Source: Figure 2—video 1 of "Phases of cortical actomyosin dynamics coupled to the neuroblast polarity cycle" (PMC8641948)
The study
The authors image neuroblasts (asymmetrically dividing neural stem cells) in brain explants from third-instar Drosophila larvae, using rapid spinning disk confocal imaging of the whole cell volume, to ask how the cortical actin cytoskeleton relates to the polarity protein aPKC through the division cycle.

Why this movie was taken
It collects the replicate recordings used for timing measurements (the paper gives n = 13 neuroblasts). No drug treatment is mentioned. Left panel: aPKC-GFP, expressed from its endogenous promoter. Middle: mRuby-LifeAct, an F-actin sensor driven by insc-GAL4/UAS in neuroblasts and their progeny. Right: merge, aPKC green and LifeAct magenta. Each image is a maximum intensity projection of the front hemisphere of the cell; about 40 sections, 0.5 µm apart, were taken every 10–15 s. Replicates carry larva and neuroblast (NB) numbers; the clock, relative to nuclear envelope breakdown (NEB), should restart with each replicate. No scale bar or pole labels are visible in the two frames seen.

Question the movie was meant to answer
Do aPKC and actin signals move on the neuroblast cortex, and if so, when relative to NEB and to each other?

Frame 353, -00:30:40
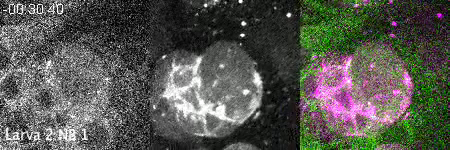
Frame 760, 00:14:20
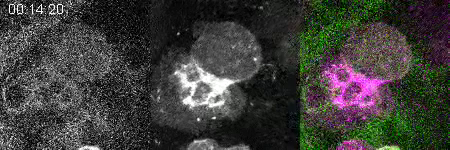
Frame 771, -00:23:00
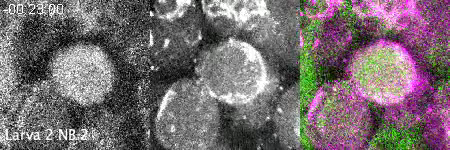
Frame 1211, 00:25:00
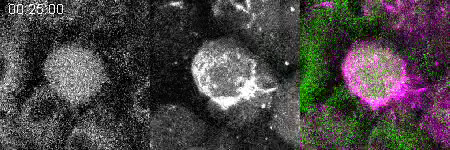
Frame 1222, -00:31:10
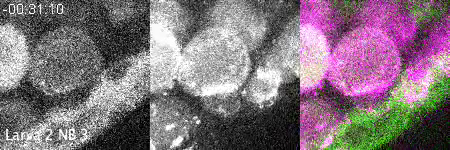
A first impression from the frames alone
Division seems to bring an off-axis progeny cluster back toward the neuroblast's basal pole. Seen: in larva 2 NB 1 (-30:40) and NB 4 (-12:50) the progeny cluster sits on the neuroblast's side. The aPKC cap then forms at the top, roughly 90 degrees from the cluster. After division (12:20-14:20 and 14:10) the cluster lies more below the neuroblast, closer to opposite the former cap. Larva 5 NB 3 shifts similarly, but larva 5 NB 2 does not clearly do so. Inference: the cap may not be misplaced. Mitotic rounding, basal contraction or insertion of the new daughter may roll the neuroblast against its cluster and restore basal alignment, with interphase drift undoing it. That would be a mechanical cycle alongside the polarity cycle. A two-dimensional projection could mimic it.

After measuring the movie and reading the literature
Off-axis daughter cluster looks realigned by cell division
When a fly neural stem cell divides with its older daughters at its side, those daughters end up looking more "below" it (clear in 2 of 8 cells measured, same direction in all 8), mostly because the surviving stem cell re-forms around the top of the dividing cell; no repeating realignment cycle is shown.

Two tests the proposed mechanism needs could not be run: following a mark on the neuroblast surface through division in 3D, and following one cell through two divisions. Rolling is therefore neither shown nor excluded, and a cycle is unsupported.

A larval neuroblast buds small daughters basally, so older daughters are expected opposite the apical aPKC cap. In Larva 2 NB1 and NB4 they lie about 80 degrees from the cap axis at metaphase, and the first reader saw them look more basal after division.

The observation holds. From 6 to 14 min after envelope breakdown the cluster's bearing rises by 37 and 36 degrees in those cells. The direction is the same in 8 of 8 measurable cells from three larvae, but only those two have intervals excluding zero. In the same measure from -7 to -1 min, five cells change by only -4 to +1 degrees, so the shift belongs to division. Landmarks move 3 px or less vertically.

Most of it is where the neuroblast ends up. The cell elongates, its apical part swells into the new neuroblast and its basal end is cut off. The neuroblast centre jumps apically by 20-25 px in the named cells. That motion alone gives 12.0 of the mean 16.8 degrees and is the larger term in 6 of 8 cells; in L5NB2 and L4NB2 it is not. Apical expansion in anaphase is known (PMC5680339).

Clusters also slide basally: 10 px in NB4, 7 in L5NB2, 6 in NB1, 5 in L4NB3, 3.5 in L5NB1, about zero in L5NB3, and the opposite way in the two already basal clusters. Pre-anaphase tracks wander by up to 6 px, so only the largest slides stand out, and only NB4 and L5NB2 peak in the anaphase window. In projection, different old cells coming into view could contribute. Pushing or dragging is inference.

Earlier cluster motion has no common direction (+7, -1, 0, +2, -5 px), against a reset by interphase drift, although one kymograph (NB1) suggests a rise before anaphase. Two CytoD cells without visible cleavage shifted 3 px or less, but with basal clusters.

The source paper does not plot cluster position in the text and Figures 1-4 that I looked at. Loyer and Januschke (PMC6138640) show that division follows the last-born daughter, which can move. An off-axis older cluster thus need not mean a misplaced cap. This is a real appearance, largely explained by asymmetric division; what remains is a small slide in a few cells, worth 3D tracking.

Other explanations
1. Rolling of the NB on its cluster. For: basalward cluster motion opposite to the NB's in 5 of 8 cells; coarse rotations of 10-20 deg in several patches; cluster term larger in L5NB2. Against: the cluster term is the smaller in 6 of 8. The deciding test, a mark on the NB surface followed through division in 3D, was not run, so rolling is not excluded. About 20% as a substantial contributor.
2. A repeating cycle undone by interphase drift. Against: cluster motion up to +6 min has no common sign in the five cells with the longest lead (+7, -1, 0, +2, -5 px); bearing flat from -7 to -1 min. For: the L2NB1 kymograph shows its cluster rising before anaphase, which disagrees with the chained track. Two divisions of one cell are needed and not available. About 5%.
3. Projection or focus change, with different old cells entering view. For: textures change. Against: low y closure error and agreement between boxes. Cannot be settled without stacks. About 25-30% for most of the slide, under 10% for the whole bearing change.
4. Field drift or rotation. Against: landmarks 3 px or less in y. Under 3%.
5. Counting the new daughter as cluster. Adds to the visual impression; boxes were placed on old cells and the shift remained.

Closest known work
PMC6138640 (passages read), Loyer and Januschke 2018, nearest: larval NBs align division with the last-born daughter (14 deg to it, 24 deg to the previous axis); that daughter sometimes moves between divisions without rotation of the whole NB-progeny cluster; ablating an older daughter has a small, non-significant effect. Same: daughter position relative to division axis, and daughter displacement. Different: last-born cell, interphase. Left as new: the bearing of the older cluster across one division, split into NB and cluster motion, in 8 cells.
PMC5680339 (passages read), Roubinet et al. 2017: more apical than basal cortical expansion in anaphase. Same: the swelling that moves the NB centre. Different: cluster not addressed in the passages read.
PMC6524966, Oon and Prehoda 2019, and PMC7887597 (cancer cells push on gel during mitotic elongation): abstracts only, not opened; leads.

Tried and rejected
Field drift. A fully stationary cluster, my first reading of the stills: rejected by registration. L5NB2 as a non-shifting case: same direction (+17 deg), but interval includes zero. Slow continuous realignment before division: rejected by the -7 to -1 min control. Interphase reset: no common direction. Fixed-box values in the +12 min window for L2NB1 and L2NB4 run past the end of those clips and are discarded. Correction to my first draft: early motion of L4NB3 is 0 px, not +2. Not measured: L1NB1, L2NB2, L2NB3, L5NB4 (no clear cluster) and the Larva 3 cell (record ends before cleavage is complete).

